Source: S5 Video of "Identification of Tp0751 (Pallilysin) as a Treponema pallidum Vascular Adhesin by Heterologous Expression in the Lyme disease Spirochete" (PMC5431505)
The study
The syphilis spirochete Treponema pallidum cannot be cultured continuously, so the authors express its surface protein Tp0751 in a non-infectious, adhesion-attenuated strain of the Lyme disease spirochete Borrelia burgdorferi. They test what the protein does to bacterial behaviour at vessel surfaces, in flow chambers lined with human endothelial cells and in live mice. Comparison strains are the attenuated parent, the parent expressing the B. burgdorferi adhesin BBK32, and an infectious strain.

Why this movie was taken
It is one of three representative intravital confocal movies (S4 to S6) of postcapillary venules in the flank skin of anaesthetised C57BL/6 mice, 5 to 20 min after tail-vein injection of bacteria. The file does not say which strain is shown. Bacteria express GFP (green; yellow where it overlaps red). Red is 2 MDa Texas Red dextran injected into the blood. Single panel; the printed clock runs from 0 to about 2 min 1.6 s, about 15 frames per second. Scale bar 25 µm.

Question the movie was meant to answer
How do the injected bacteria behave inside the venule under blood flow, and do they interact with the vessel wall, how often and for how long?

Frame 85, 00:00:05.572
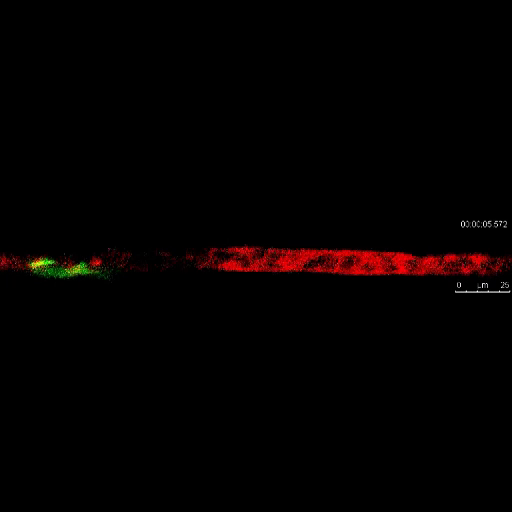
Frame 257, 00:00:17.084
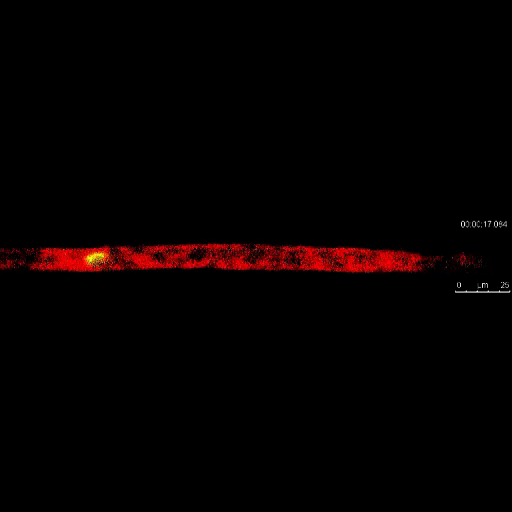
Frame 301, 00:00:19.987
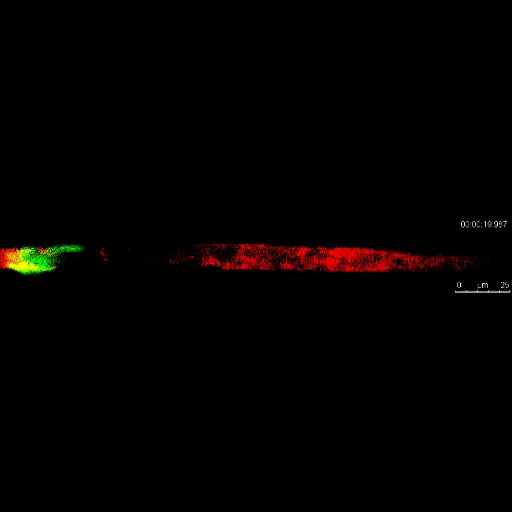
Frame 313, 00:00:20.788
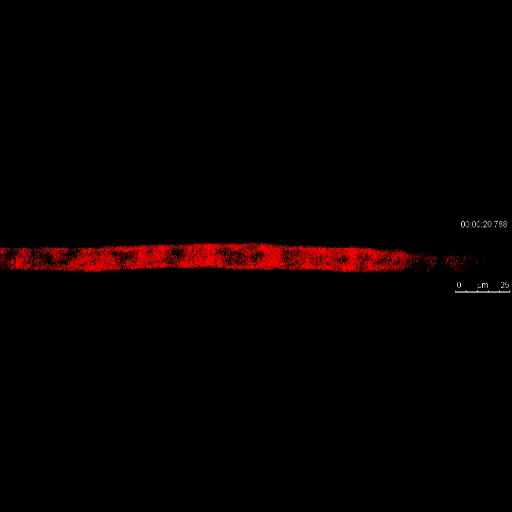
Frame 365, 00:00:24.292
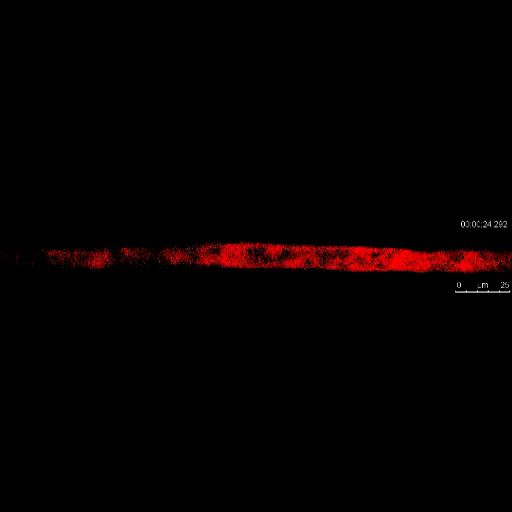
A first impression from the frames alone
Spirochete masses travel as slow plugs, with cell-free plasma ahead and a train of packed blood cells behind. Seen: at frame 301 a lumen-filling GFP mass has bright plasma ahead and a plasma-poor stretch of about 50 µm behind it that travels with it. Frame 1355 repeats this with an even clearer order: uniform plasma, GFP mass, dark stretch of roughly 60 µm, refilled lumen. Established: a large, slow particle such as a leukocyte in a narrow vessel queues erythrocytes behind it and leaves a plasma gap ahead. Inference: many of these bacteria may be riding on an unlabelled leukocyte or platelet-rich aggregate rather than floating free. That could reflect early capture by blood cells, and would mean such objects should not be counted as free bacteria in an adhesion assay.

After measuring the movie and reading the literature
Some bacterial masses mark plugs in blood flow
In one narrow mouse venule, 7 of 17 measured passages of fluorescent spirochetes had clear plasma just ahead and a dark, apparently cell-packed stretch just behind, but the movie cannot show what forms the plug.

What would settle the reader's idea, a label for leukocytes, platelets or red cells, is absent. Carriage by blood cells is therefore untested.

The movie shows one skin venule, 10.6-13.9 µm wide where in focus, flow right to left, with the BBK32-expressing strain.

The pattern is real. At frames 293-297 a GFP mass fills the lumen; plasma ahead is bright (red 202-207) and the stretch behind almost black (5, against a local median of about 141), with the vessel unchanged afterwards. All seven times named by the reader show it. Of 17 hand-chosen passages measured, 7 meet a criterion set afterwards and 9 do not; one is met only at the dim vessel end. Size does not predict it: 5 of 13 passages above 130 µm2, 2 of 4 below.

A local test found the order in 29 frames, 24 with GFP; GFP shifted in time gave 5.4 on average and 12 at most. Frames within a passage are not independent. Several results limit the claim. Dextran steps of either direction are equally common overall (49 and 52 frames at log2 >1; 14 and 12 at >2), and only those with GFP favour plasma ahead (27 against 5; 12 against 1). At log2 >1, 22 plasma-ahead frames lacked GFP. Only 28% of objects over 60 µm2 stood out from GFP-free frames.

'Slow' is not established. Strong events move at 182-336 µm/s, the blood pattern at about 210-260, and larger objects are not slower than small ones.

A lumen-filling body with red cells queued behind is the likeliest explanation, but inferred. A bacterial aggregate is slightly favoured; BBK32 aggregates plasma fibronectin in solution, which is only suggestive. A hidden blood cell fits the C- and ring-shaped outlines and plugs with little GFP, but none is resolved and plasma signal lies inside the shapes. Passive collection, as simulated for particles, is a third option.

The pattern was absent from the Tp0751 movie, whose vessel is about 22 µm wide, and the parent movie has too few objects. Strain and vessel width are confounded; one venule supports no strain claim.

Figure 5, the whole supplement and the text passages read do not mention it; part of the intravital Methods was unread. Since the assay counts bacteria pausing on the wall, the suggested miscount is probably small. Labelled leukocytes and platelets, and a check of the inoculum for clumps, are the next tests.

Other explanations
(a) Unlabelled leukocyte or platelet-rich body carrying bacteria, about 30%. For: C, ring and fork shapes (209, 1113, 1757) and plugs with little GFP. Against: no dextran-excluding body resolved inside them; plasma signal inside the C at 1113; no strong GFP-free plug. Leukocyte number passing is unmeasured; my rough expectation of about 15 in 2 min is inference.
(b) Unbound bacteria collected in the plasma gap at the front of a cell train, about 20%. For: GFP lies at the plasma/dark edge, front yellow, rear green; capture of 1 µm particles is simulated in PMC5511268. Against: in that simulation most particles at 12 µm diameter marginate; the index mass keeps its shape over four sampled frames.
(c) Mixed causes, about 10%.
(d) Focus shift or vessel movement: explains many GFP-free dim stretches and phase changes (frame 1445), and may add to the dark left end at 1353; it does not explain the index event. <5% for the seven.
(e) Chance link with GFP: unlikely by the shift test, but frames within a passage are not independent and passages were grouped by hand.
(f) GFP bleed into red may raise red inside masses (frame 1609), not in the GFP-free plasma ahead.

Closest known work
Nearest paper opened: PMC5511268 (passages), simulated bolus flow capturing 1 µm particles between red cells, 8-22 µm vessels. Same: particles held in plasma spaces. Different: particle size, no occluding mass, simulation. Left as new: the dextran order around spirochete masses in 7 of 17 measured passages in one live venule.
PMC2542414 (passages): intravital Borrelia in skin venules; leukocyte adhesion unchanged by spirochetes, anti-CD41 did not inhibit vessel interactions. No flowing plugs in the passages read.
PMC2671840 (passages): BBK32 aggregates plasma fibronectin in solution; a possible route to clumping, not tested here.
Not opened: PMC7171858, PMC2408724, PMC2740820. Red-cell trains behind leukocytes are established knowledge; two searches retrieved no primary paper.

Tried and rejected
Whole-width step detection and dark-pixel fraction (122 plasma-ahead frames, 33 with GFP; 120 reversed, 15 with GFP) were dominated by dim vessel ends and focus changes. In the bright middle, both directions of step remained equally common overall. Size-linked speeds may be aliased; they do not show large objects to be slower (median 255 µm/s over 150 µm2, 166-177 for 30-100 µm2). A hidden dextran-excluding cell was looked for and not shown. First-submission errors corrected: speed range left out 336 µm/s, polarity was overstated, and the aggregate was favoured too strongly.

